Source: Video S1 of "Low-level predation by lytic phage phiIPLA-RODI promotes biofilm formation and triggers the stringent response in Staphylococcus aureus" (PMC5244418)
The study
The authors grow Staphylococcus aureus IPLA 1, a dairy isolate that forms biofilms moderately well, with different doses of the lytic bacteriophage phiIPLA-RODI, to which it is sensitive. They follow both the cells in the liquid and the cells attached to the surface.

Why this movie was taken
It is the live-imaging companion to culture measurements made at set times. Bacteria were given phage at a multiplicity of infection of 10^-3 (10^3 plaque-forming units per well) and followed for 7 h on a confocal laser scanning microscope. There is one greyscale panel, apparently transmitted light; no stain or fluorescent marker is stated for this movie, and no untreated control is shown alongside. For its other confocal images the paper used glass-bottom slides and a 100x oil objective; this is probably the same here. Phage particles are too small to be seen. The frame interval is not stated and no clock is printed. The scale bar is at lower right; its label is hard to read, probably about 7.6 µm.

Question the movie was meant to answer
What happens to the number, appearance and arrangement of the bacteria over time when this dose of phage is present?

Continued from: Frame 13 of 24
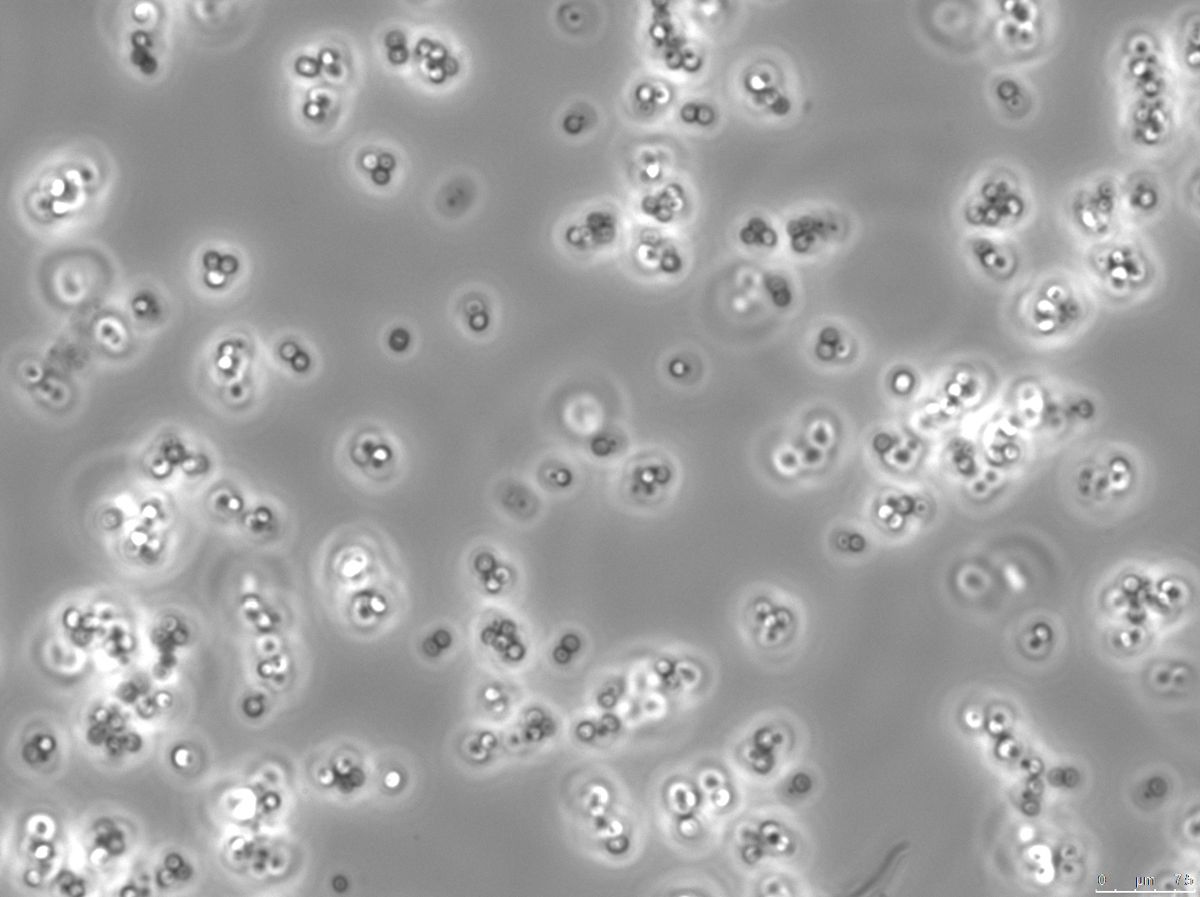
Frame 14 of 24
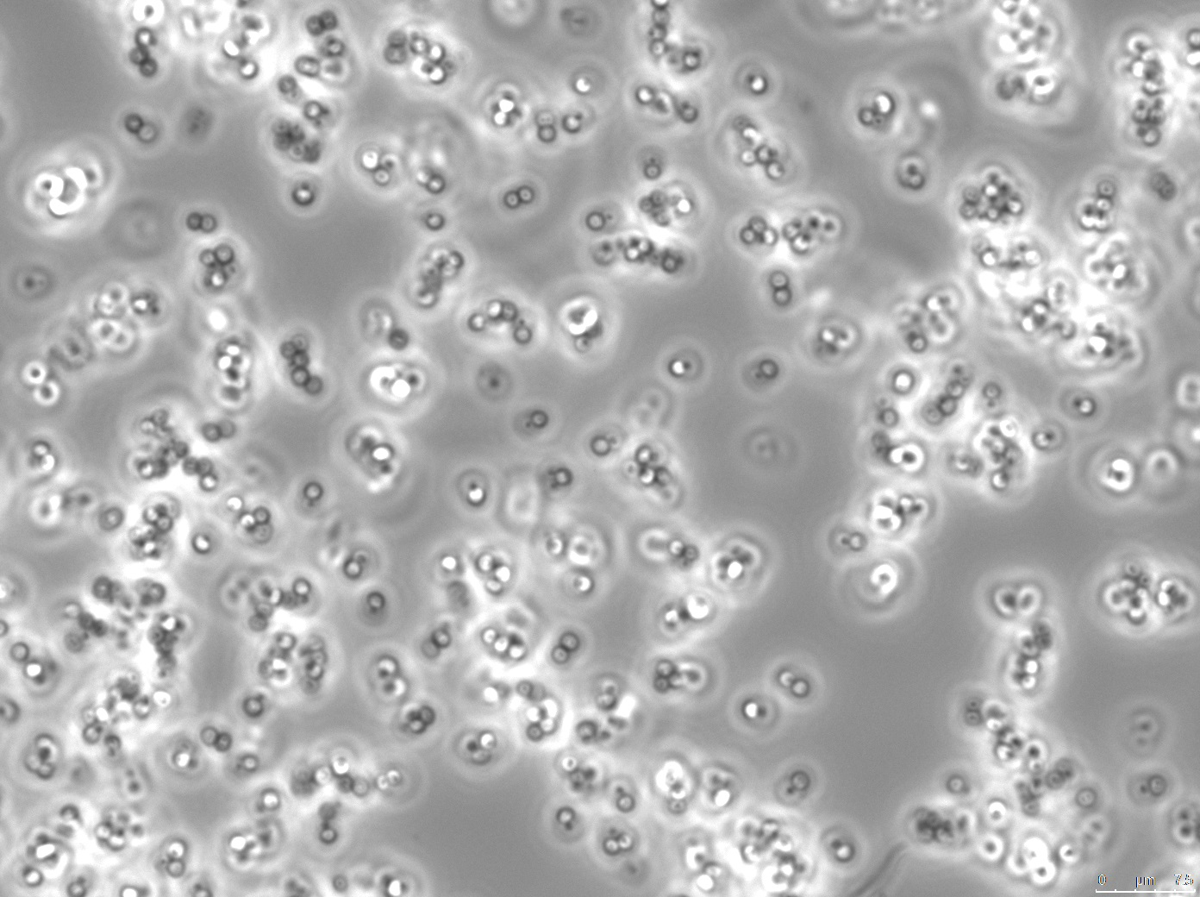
The staphylococci are still outrunning the phage: cells near the glass have risen by about 1.6 times in one interval, continuing a steady exponential rise. If the frames are evenly spaced (about 18 min), this means a doubling time of roughly 27 min, a rate that fast-growing S. aureus could reach by division. The total therefore does not require a surge of settling. The positions do show arrivals: many singles, pairs and short chains now sit in former gaps, so daughters born in the liquid or in nearby clumps are landing on open glass. Growth in place adds to it: a pair left of centre is replaced by a short chain of about four at nearly the same place.

Clumps on the left and upper right are merging into a patchy network, yet attachment remains reversible. The right-hand clump has rearranged and lost overlying cells, and two small groups near it have gone, leaving clean glass, which favours detachment over lysis.

Part of the granular smear is still visible at its old site beside intact cells. The central pale body has not kept its form and similar ones appear elsewhere, so defocused or drifting cells now explain it as well as ghosts do. Widespread killing is not visible, although the crowd now offers phage abundant hosts.

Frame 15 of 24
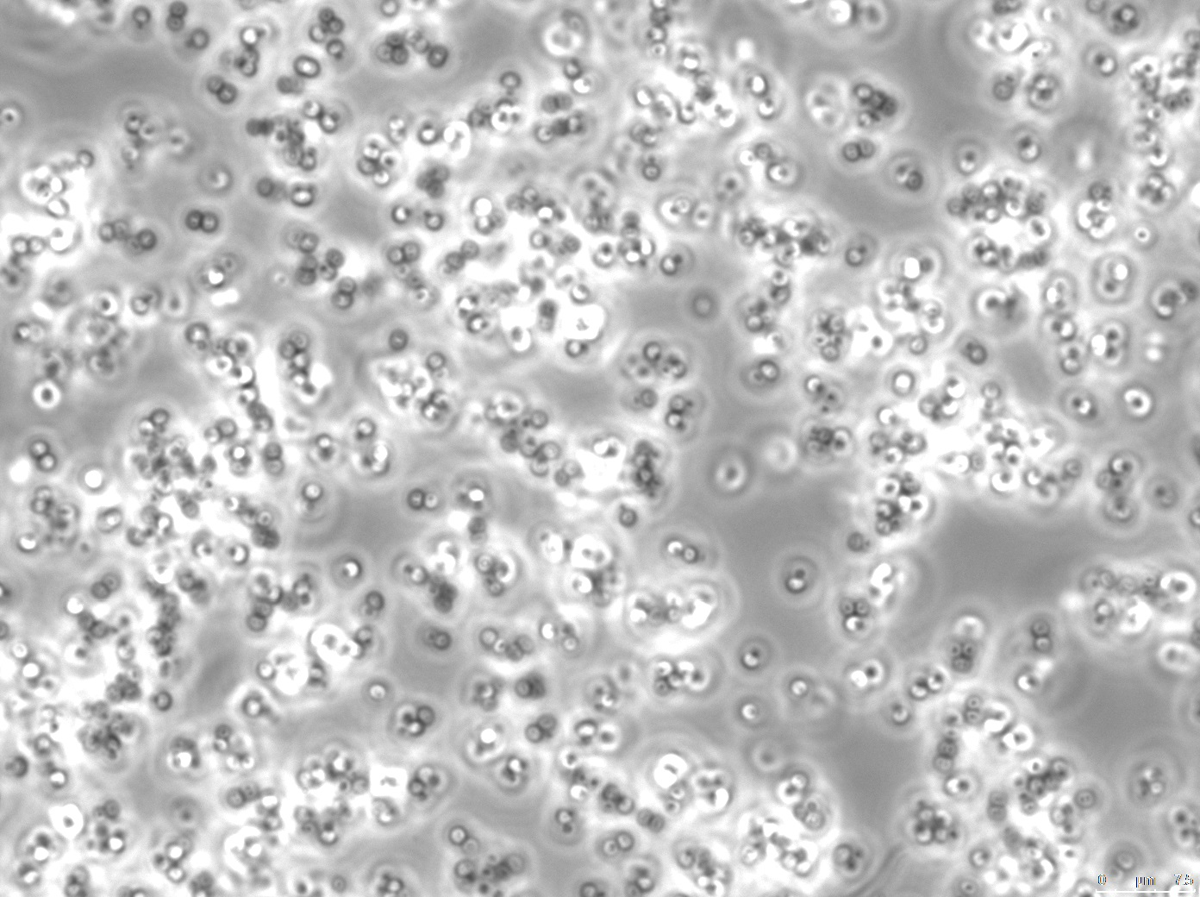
The staphylococci are still multiplying faster than phage removes them, and the patchy layer is closing up and thickening. Cells near the glass have risen by roughly half again, about what one interval of the recent exponential growth would give. Above the centre, a loose set of small groups becomes one crowded clump of a few dozen cocci. That is rather more than a single doubling there would supply, so settling or crowding-in from neighbours probably contributes. Growth in place is also seen, for example a pair below and left of centre that becomes three or four cocci.

Right of centre, neighbouring groups have joined into one mass. Many clumps now glare where defocused cells lie over focused ones, so stacking is probably increasing. The layer is still being remodelled: the dense upper-right clump has thinned and spread into smaller groups of intact cocci, favouring shedding or rearrangement over lysis.

The pale body near the centre has gone without visible debris, further weakening the ghost interpretation. Most focused cocci keep sharp outlines, so any infection is either still hidden or confined to few cells.

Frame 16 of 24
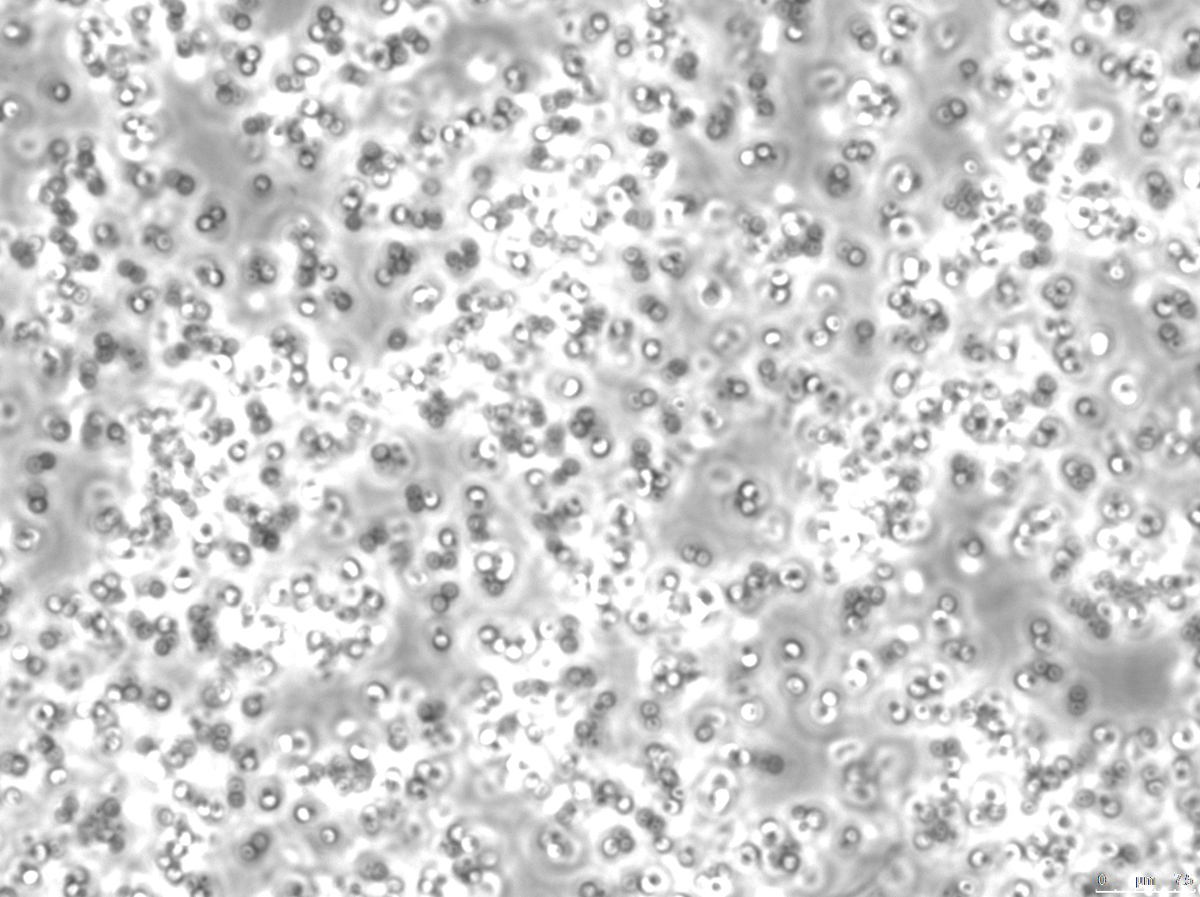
The staphylococci have nearly closed the gaps and form an almost continuous, uneven layer, so production of cells still exceeds visible phage killing. The cells that can be counted near the glass rise by about a third, a smaller step than before, but overlap and glare now hide many, so this may be an undercount rather than slower growth. Scattered singles, pairs and small groups fill most of the open glass, including the large space right of centre. That pattern points to settling from a crowded liquid, with division adding cells that cannot be followed individually here.

Anchorage varies between neighbours: a few pairs on the left stay almost in place, while the dense ring-shaped clump at the upper right has broken up and its cells have been replaced or rearranged. Around the right-hand clumps, some cocci have become small, irregular specks without crisp walls. This could be early lysis, since phage now has many hosts, but light scattered by overlying cells could also blur intact cocci. Many sharply outlined pairs remain beside them, so widespread lysis is not established.

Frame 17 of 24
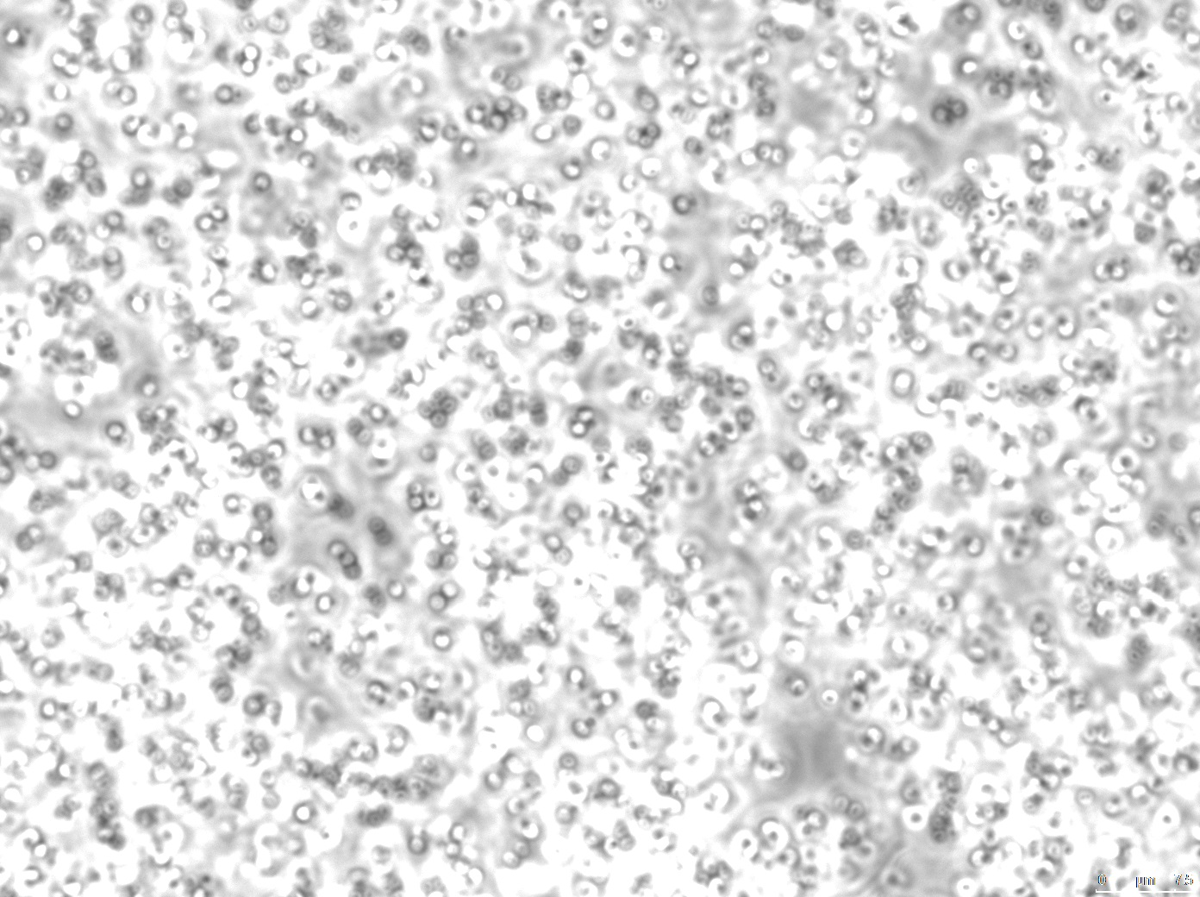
The staphylococci now form a nearly confluent, deeper layer, so cell supply still exceeds visible phage killing. The gain looks smaller than in recent intervals, but glare from overlying cells hides part of the count, so slower growth cannot be inferred. Most remaining gaps, including the large one at the lower right, have filled with pairs and small groups, which again suggests settling as well as division. At the upper right, a pair is replaced by a compact group of about four at the same place, consistent with division.

Several groups left of centre keep their positions and form a firmly held base, while cells around them are reshuffled. One newly cleared patch on the left holds a row of three intact cocci and no debris, favouring movement over lysis.

Small, irregular fragments and a few pale, grainy bodies are now more widespread, including on the left. Early lysis is becoming more plausible, but overlap and defocus could produce the same look, and many neighbours remain sharply outlined.

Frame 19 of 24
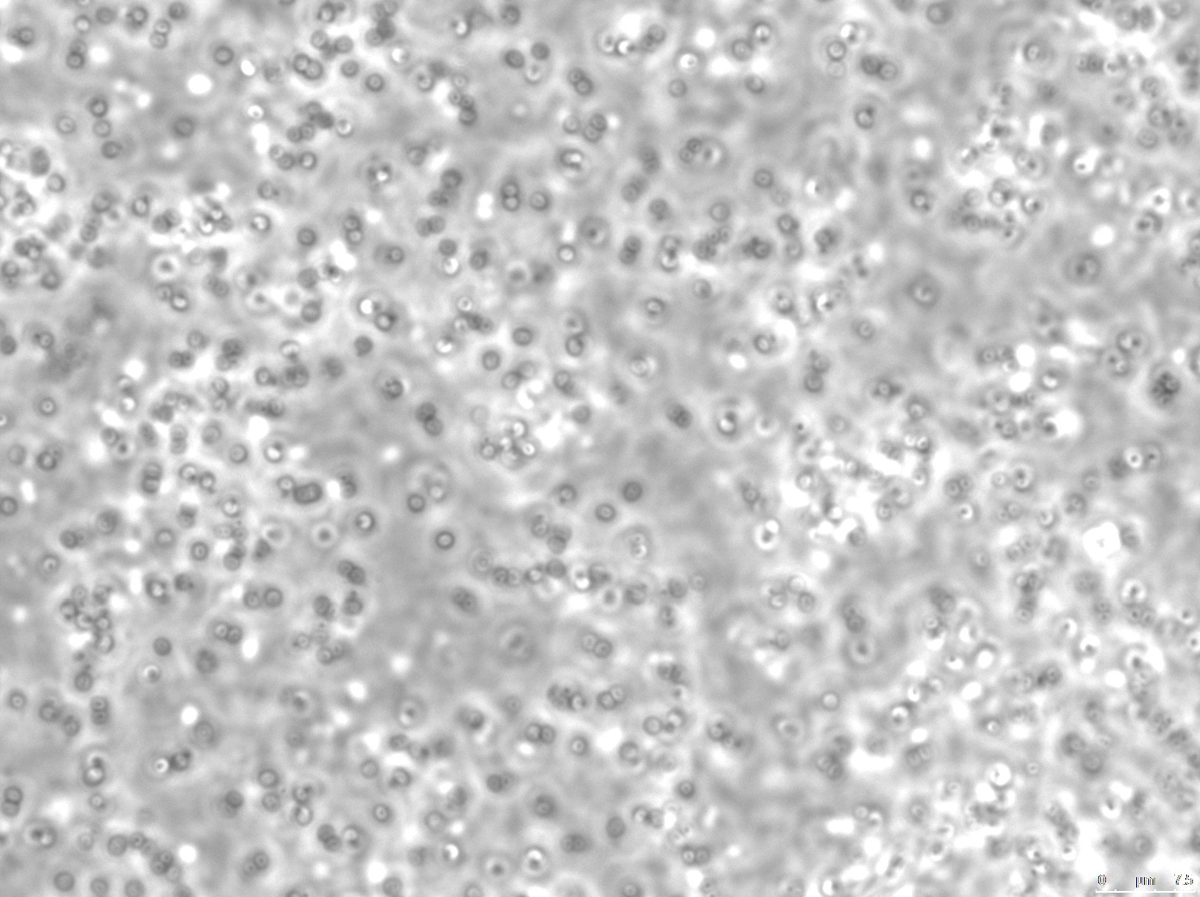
The staphylococcal population has collapsed, and phage lysis has probably overtaken growth. The first half of the interval already shows a slight fall in countable cells and thinner patches, with a few pale bodies made only of fine granules and no wall outline, the best candidates yet for burst cells. In the second half more than half of the cells near the glass go, and the glare from overlying cells gives way to open, even background. Growth could not cause this, and the loss spans the whole field, unlike the earlier patchy shedding.

Related staphylococcal myoviruses release tens to hundreds of phages per infected cell, in one case after only about 25 min [PMC6843549]. At this low dose a few such rounds are needed before phage outnumber hosts, and sparse early cells probably slowed the first encounters; then most remaining cells can be infected almost together. Many cocci on the right are now pale with weak outlines, while sharper singles and pairs persist on the left. The pale ones may be damaged, but intact cells slightly off focus looked much the same early on. The sharp ones may be uninfected, not yet burst or resistant.

Detachment of the upper cells, helped by a focus shift, could contribute, since no individual burst is caught. The groups I called a firm base can no longer be traced, so that claim was too strong.

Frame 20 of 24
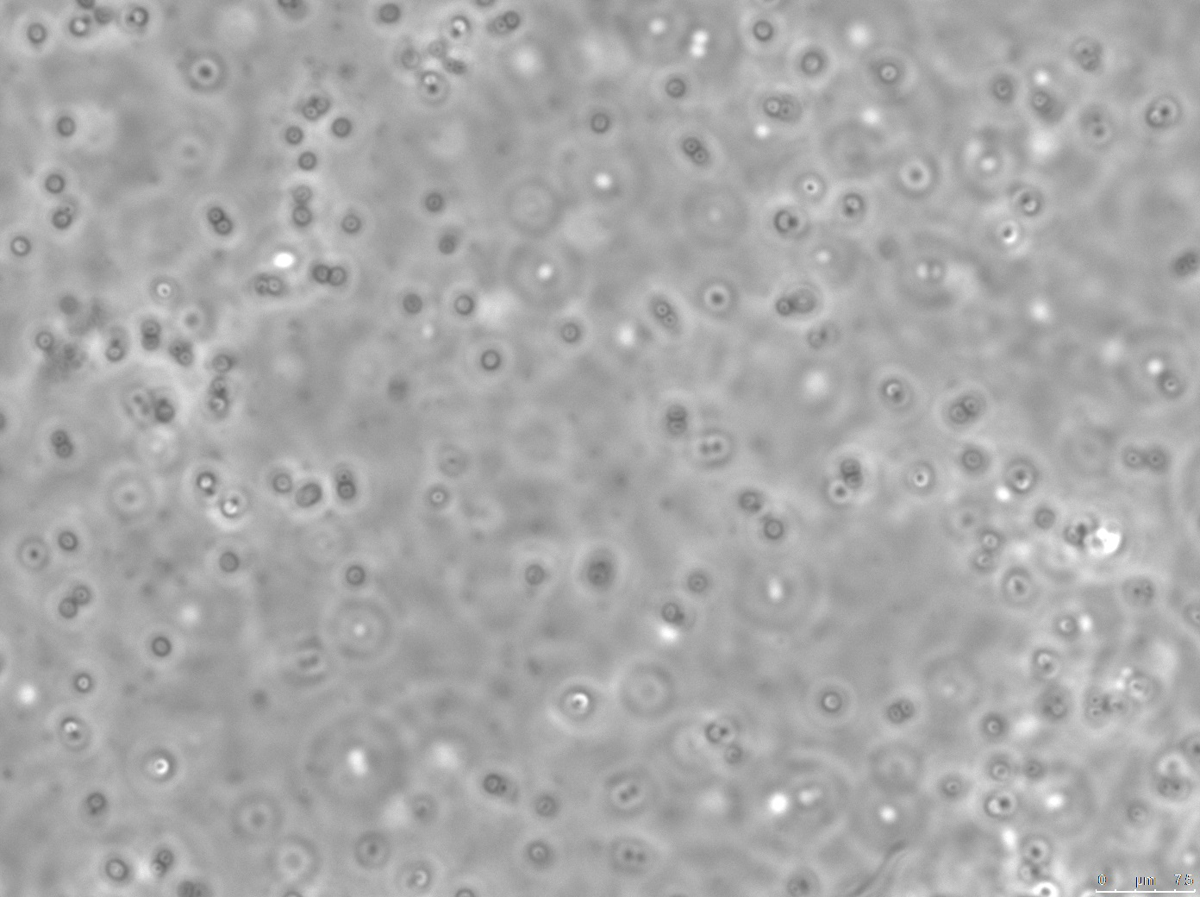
The staphylococcal population is still collapsing, which strengthens phage lysis as the main cause. Cells near the glass fall by roughly three-quarters, to a little over a hundred. The overlying crowd has gone too, leaving scattered, separately ringed cells in the liquid. Simple detachment should have left the liquid crowded, although cells could also have drifted out of view.

Loss is selective, even between neighbours. Left of centre, a row of small groups and several single cocci keep their places and sharp outlines while cells around them vanish, so a focus shift cannot explain most of the drop. These survivors show no clear division. They may be uninfected, late in infection, tolerant or already dead.

Fine specks are now visible between the cells. The same glass was nearly free of them before the layer formed, so they probably include lysis debris. Some cocci on the right are pale with dark internal dots, but intact cells just off focus looked alike early in the movie, so damage cannot be read from this. On the left, the two-lobed granular patch that stuck before the layer closed is exposed again at the same site, and so is the thread at the lower edge. Both predate the collapse, so neither is evidence for it. Individual bursts are still not caught.

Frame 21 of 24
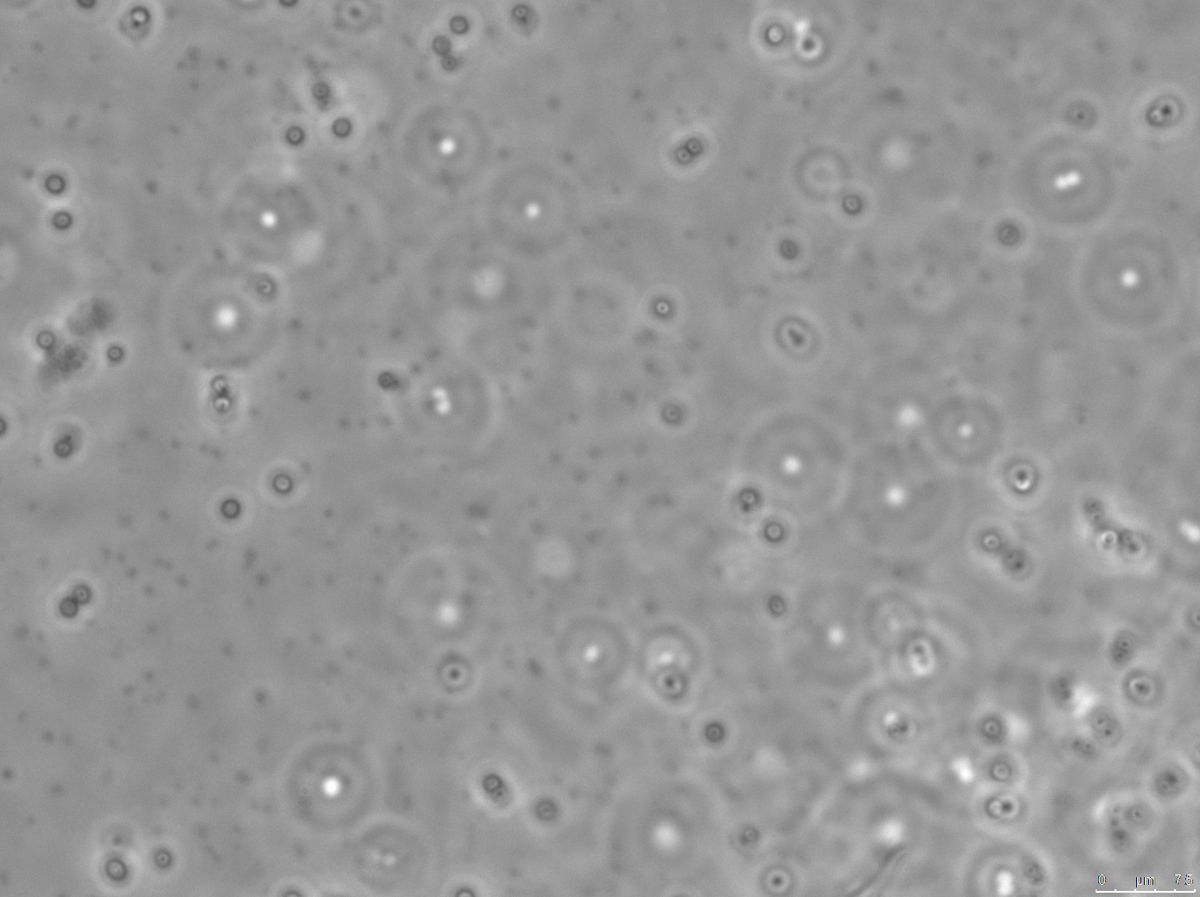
Phage lysis is probably still removing staphylococci: cells near the glass have roughly halved again, to about 50 or 60. Many losses are of single members. Several pairs on the left are reduced to one coccus while the partner stays put, and the chain above them has largely gone. Such piecemeal loss fits cells bursting at different times better than whole clusters lifting off, although weakened anchorage could also free individual cells, and the vacated sites show no obvious cell remnant.

Fine specks, several hundred of them, now stud the glass across the whole field. Before the crowded layer formed the glass was almost free of them, so they came with the crowd or its collapse and are probably wall and membrane remnants. Some keep their earlier places, so they are stuck there; thinning of the overlying cells also makes them easier to see. The two-lobed granular patch on the left persists at the site it has held since long before the collapse, so it is not a product of this wave of lysis.

Surviving pairs show no clear division. Well-separated cells remain suspended, and they could be unburst, resistant or merely detached. Some right-hand cocci look pale with dark dots, which could mean damage, but focus alone gave intact cells that look early on.

